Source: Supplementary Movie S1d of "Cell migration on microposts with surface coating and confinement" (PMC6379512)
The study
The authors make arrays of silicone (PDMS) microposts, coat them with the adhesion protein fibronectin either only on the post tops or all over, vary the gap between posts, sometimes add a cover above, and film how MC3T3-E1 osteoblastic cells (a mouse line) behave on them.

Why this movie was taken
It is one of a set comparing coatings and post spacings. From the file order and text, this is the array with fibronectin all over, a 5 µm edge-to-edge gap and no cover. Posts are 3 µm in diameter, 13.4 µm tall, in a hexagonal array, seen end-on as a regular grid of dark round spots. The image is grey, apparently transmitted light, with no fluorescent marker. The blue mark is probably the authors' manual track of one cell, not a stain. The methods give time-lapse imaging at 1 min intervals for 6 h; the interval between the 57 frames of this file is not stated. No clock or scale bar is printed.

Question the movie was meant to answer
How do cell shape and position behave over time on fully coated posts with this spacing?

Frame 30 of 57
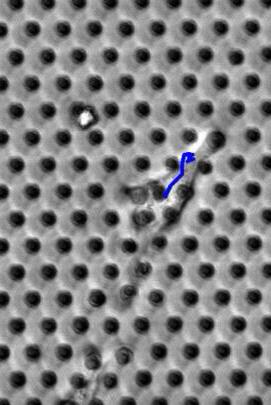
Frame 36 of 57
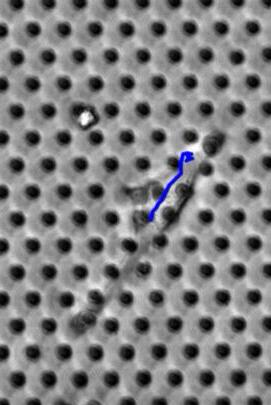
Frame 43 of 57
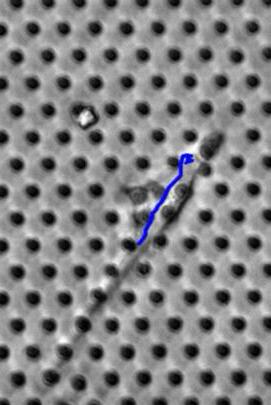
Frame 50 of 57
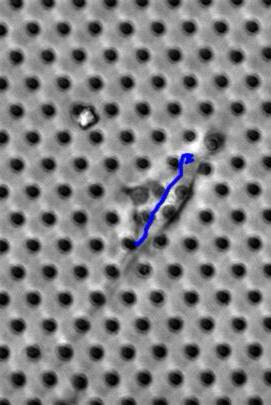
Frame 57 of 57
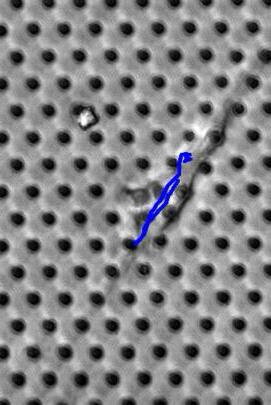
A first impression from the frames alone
Polarity reverses after the front loses grip, and the old tail becomes the new front. Seen: the long front process is still dark at frame 47 and fading by 49-50. Material spreads around the old rear anchor at about frames 50-52 and grows outward from it, while the mark turns back at about 51. New protrusion at the old rear therefore starts close to, or just before, the turn of the mark. Established: competing protrusions and tension can set polarity in elongated cells. Inference: failure of weak front adhesions may hand leadership to the better anchored end. Contact with the lower cell is a live alternative, because the front's farthest reach lay next to a post that cell was bending. One event only.

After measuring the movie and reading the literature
Squeezed cell lets go, then reverses direction
One bone-forming cell squeezed between soft posts lost its hold at its advancing tip, the bent post at its tail sprang partly back, and a new front grew from the old tail as the cell turned back; whether the first event caused the others is untested.

The reversal is real, but it is one event in one cell, and its cause is untested. No cut of an isolated front, no Rac signal and no finer time steps exist here, and the repeats I could count do not support a general rule.

What is seen: the cell, squeezed between posts, abandons its upper process at frames 27-29 and advances to the lower left. By 42-48 a thin front process pulls a post near the bottom toward the cell by up to 3.4 px, against about 0.1 px of noise in distant posts. Meanwhile the rear post is dragged inward from about 3 to 14 px. Between 48 and 49 the tip post returns to rest, the front process loses contrast, and the rear post springs back by about a third, one of its two largest one-frame drops at every threshold tried. At 51-52 material spreads past the rear post, which relaxes again, and the next post is pulled toward the cell. The authors' mark turns in the same 51-52 window, so protrusion cannot be placed before the turn.

A tensed cell losing grip at one end and leading from the other is the best reading, at about one half. Several measurements go against it. The rear post already slackened at 46-47 and the front thinned at 47-48, before the tip post was released, so a drop in contractility may have come first. The largest later relaxation goes with new growth, not front loss. The neighbouring lower cell pulled its post again at 49; that post has four such onsets in the movie, and no contact is resolved, yet contact cannot be excluded.

Across movies, four end losses can be read. Only this one was followed by a newly started protrusion at the opposite end. In this cell's earlier swap and in S2a the other protrusion had already begun; in S1a, on post tops, the tail let go and the same tail re-extended. S1b and S1c barely move, and S2b cannot be read.

The paper describes the movie only as locomotion between posts. Fig 7 plots folded tracks; Figs 3-6 are fixed cells and Fig 8 mean speed. The nearest paper opened, PMC12757058, already describes cells that snap after losing grip of a junction, lose polarity and elongate again on hexagonal networks; reversals on lanes are also established. What is left is a readout from bending posts at both ends in one reversal: a useful illustration, worth counting in the authors' other tracks, but not a discovery.

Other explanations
1. Fall in contractility or a polarity change came first, and front loss followed. Probability 0.25. For: rear slackening at 46-47 and front thinning at 47-48, both before the tip post is released. Against: the tip post is still loaded at 48, and the rear partly recovers (10.6 to 11.7 px) at 47-48.
2. Contact with the lower cell. Probability 0.2. For: post (81,379), one pitch from the tip post, is pulled away from the marked cell again at 49, (-1.8,4.1) px, the frame the tip lets go. Against: that post has 4 onsets in the movie (24, 37, 49, 52), so chance is about 7% for a given frame; no joined membrane is resolved. It cannot be excluded.
3. Focus, contrast or tracking-mark artefact. Probability 0.05. Against: far posts are stable, posts move in sensible directions, and post motion and the new process do not depend on the mark.

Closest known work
Nearest: PMC12757058 (opened, passages), macrophages and HUVECs on adhesive hexagonal networks. It reports a stick-slip cycle: an elongated cell snaps after losing grip of a junction, loses polarity and elongates again; arms compete in seesaw oscillations. Same: loss of grip, snap, repolarisation. Differs: flat patterns, other cells, no bending posts.
PMC11062138 (opened, passages), review of one-dimensional lanes: spontaneous reversals, protrusions at both ends, competition through membrane tension with a clutch; back protrusions favour reversal. It cites force changes at the two ends as uncorrelated, which speaks against assuming coupling here.
PMC7153896 (opened, passages): MDA-MB-231 cells depolarise at the lane end and repolarise to the other end; the trigger there is a non-adhesive barrier.
PMC5436877 and PMC13279283 (openings only; not opened): protrusion-adhesion feedback on post-density arrays; long-range Rac-Rho coupling.
Left as new: only the post readout at both ends during one reversal of a cell between posts.

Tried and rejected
First lattice fit had a wrong pitch, refitted in a check. The single-axis kymograph missed the front process. The a check tracker lost the rear post at 39-46; replaced in a check and checked at three thresholds in a check. Rejected: 'protrusion before the turn' (same 51-52 window); 'front loss as a general trigger' (1 of 4 end losses); my first statement that S1a grows no new tail protrusion (wrong: a check shows the tail re-extending and re-gripping by 78). The frame interval is not stated; 57 frames over 6 h would be about 6 min, inference only.

